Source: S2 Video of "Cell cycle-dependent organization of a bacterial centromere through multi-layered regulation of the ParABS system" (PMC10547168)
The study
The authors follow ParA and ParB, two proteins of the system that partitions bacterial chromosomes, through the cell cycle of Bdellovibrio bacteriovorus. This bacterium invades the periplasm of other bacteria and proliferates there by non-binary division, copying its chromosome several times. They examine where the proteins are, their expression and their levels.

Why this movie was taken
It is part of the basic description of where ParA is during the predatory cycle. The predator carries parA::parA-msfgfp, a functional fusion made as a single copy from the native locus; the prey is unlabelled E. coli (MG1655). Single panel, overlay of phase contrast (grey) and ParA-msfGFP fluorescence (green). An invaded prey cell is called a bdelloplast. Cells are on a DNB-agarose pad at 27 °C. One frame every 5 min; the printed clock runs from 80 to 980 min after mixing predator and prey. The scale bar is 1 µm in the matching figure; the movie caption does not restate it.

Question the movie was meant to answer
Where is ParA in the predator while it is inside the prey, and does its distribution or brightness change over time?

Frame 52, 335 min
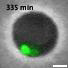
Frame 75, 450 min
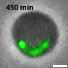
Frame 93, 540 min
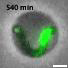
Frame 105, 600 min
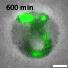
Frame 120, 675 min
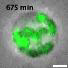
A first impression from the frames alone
The ParA pool repeatedly relocates along one multi-nucleoid filament instead of coating it or staying at one site. Seen: at 440 min almost all ParA-msfGFP is at one end while the rest of the dense filament is nearly dark. At 450 min it lies at both ends and the bend, at 515 min mainly at the bend, at 540 min mainly in one arm, and at 565 and 590 min mainly at the bend. Emptied arms stay visible in phase, so loss from view does not explain this. Established: ParA-family ATPases release DNA when ParB stimulates hydrolysis, and some relatives (Soj, F-plasmid ParA) relocate between nucleoids or nucleoid lobes. Inference: one shared pool may be redistributing among several chromosomes in one cytoplasm, possibly as collective release and rebinding. Most moves finish within one 5-min step, so rhythm, direction and wave type are undetermined.

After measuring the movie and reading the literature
ParA shifts along the growing predator filament
Inside its prey, one growing predator filament repeatedly shifted a large share of its chromosome-sorting protein ParA from one stretch of its body to another within 5 minutes, a movement the authors already report and which resembles known ParA shuttling in other bacteria.

Bdellovibrio grows inside its prey as one filament with several chromosome copies. ParA binds DNA and helps ParB separate the chromosome origins. The claim was that the ParA pool moves repeatedly among the ends, arms and bend.

What could not be tested comes first: no movie labels DNA, none uses a mutant or free GFP, and frames are 5-8 min apart. The mechanism is therefore untested.

The movement is real. Between 435 and 550 min, 7 of 23 steps move at least 15% of the signal between the two halves of the filament. The right half goes from 23% at 440 min to 80% at 480, 50% at 485, 83% at 540 and 46% at 550. When one half gains the other loses in 20 of 23 steps, in absolute signal. Phase contrast at the same places hardly changes, and harsher clipping leaves 6 or 7 of the 7 steps. ParB in S1 moves this much in 1 of 16 steps.

Several results narrow the claim. The best 30% of the filament holds 60% or more of the signal in only 2 of 24 frames, and 7 of 24 frames have two separated zones, so this is a large share, not the whole pool. The total changes by over 10% in 7 of 23 steps. The short early cell also shows jumps (5 of 37 steps). There is no significant rhythm (p = 0.22).

In the second ParA cell (S3), 7 of 10 steps move at least 15% of ParA between halves, but so do 4 of 10 for ParB. A strong exchange between two sites (r = -0.94) used hand-picked sites; evenly placed sites give a median of -0.48 for ParA and -0.20 for ParB, and the ParA total falls. S3 agrees, but weakly.

The likeliest account is redistribution of ParA between stretches of one shared cytoplasm, seen in 2 of 2 cells. Whether it is a collective switch or several local gradients sharing ParA is open; the two-zone frames favour the second. Tilt along the optical axis is unlikely before the arms cross near 590 min, but not excluded.

The paper already says ParA accumulations moved 'from one subcellular region to another', citing this movie, and plots a kymograph to 445 min. Outside it, the nearest result is F-plasmid ParA flipping between nucleoid lobes, one of four in one case. What is left as new is a count and the opposite changes of the two halves in one cell. Fast imaging with DNA and ParB labels would decide the mechanism.

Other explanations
1. Several local ParA gradients, each working on its own chromosome copies and drawing on common ParA (about 0.55; the authors' view). For: multi-zone frames, 7 of 24. Against: opposite half-changes in 20 of 23 steps, though these also fit it.
2. Filament bending along the optical axis (about 0.05-0.1). For: total changes up to 24%, and in S3 ParB also shifts between halves in 4 of 10 steps. Against: steady phase at fixed spots. More plausible after about 590 min, when arms cross.
3. Focus drift, bleaching, display scaling (under 0.05): would change both halves together; they do so in only 3 of 23 steps.
4. Denoising (Denoise.ai) or clipping: may change contrast; the main count survives harder clipping. The raw data are not available to test denoising.
5. Free GFP diffusing: should even out quickly (established knowledge). Strain GL1212 is listed but has no movie here.

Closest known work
PMC10547168 (source, opened): the same cell and same movement, stated in words and by a kymograph to 445 min. It differs only in lacking counts and an exchange test.
PMC11067062 (opened): nearest outside paper. F-plasmid ParA flips between nucleoid lobes, and in a four-lobe cell was very often on one lobe; flipping is said to occur in chromosomal systems too. Same: abrupt moves of ParA between DNA masses. Differs: plasmid cargo, DNA labelled, 1-min sampling, and stronger one-site concentration than here.
PMC7186360 (passages opened): tagged Bdellovibrio ParA3 (same gene, bd3906); no shifts in the passages read.
PMC11318664 (passages opened): says ParA's role in Bdellovibrio segregation remains to be elucidated.
PMC5389482, PMC4852455, PMC3718342: search summaries only; ParF shuttling, and ParA in Streptomyces hyphae.
Left as new: only counts of the shifts and the opposite changes of the halves in one cell.

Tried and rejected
Rhythm: p = 0.22. ParB amount as driver in S3: r = 0.11. Peak jumps as a mark of the window: rejected, 6 of 23 against 10 of 37 early. Constant pool in S3: not shown, CV 18% and falling. S3 r = -0.94 as evidence on its own: weakened, hand-picked sites. 'The lower-tip ParB focus stays put' from my earlier draft: too strong, since its signal ranges 38-131. The fixed-angle sectors of a check mix growth with redistribution. A check stopped on a formatting error after its first measurements; the rest was run in a check.

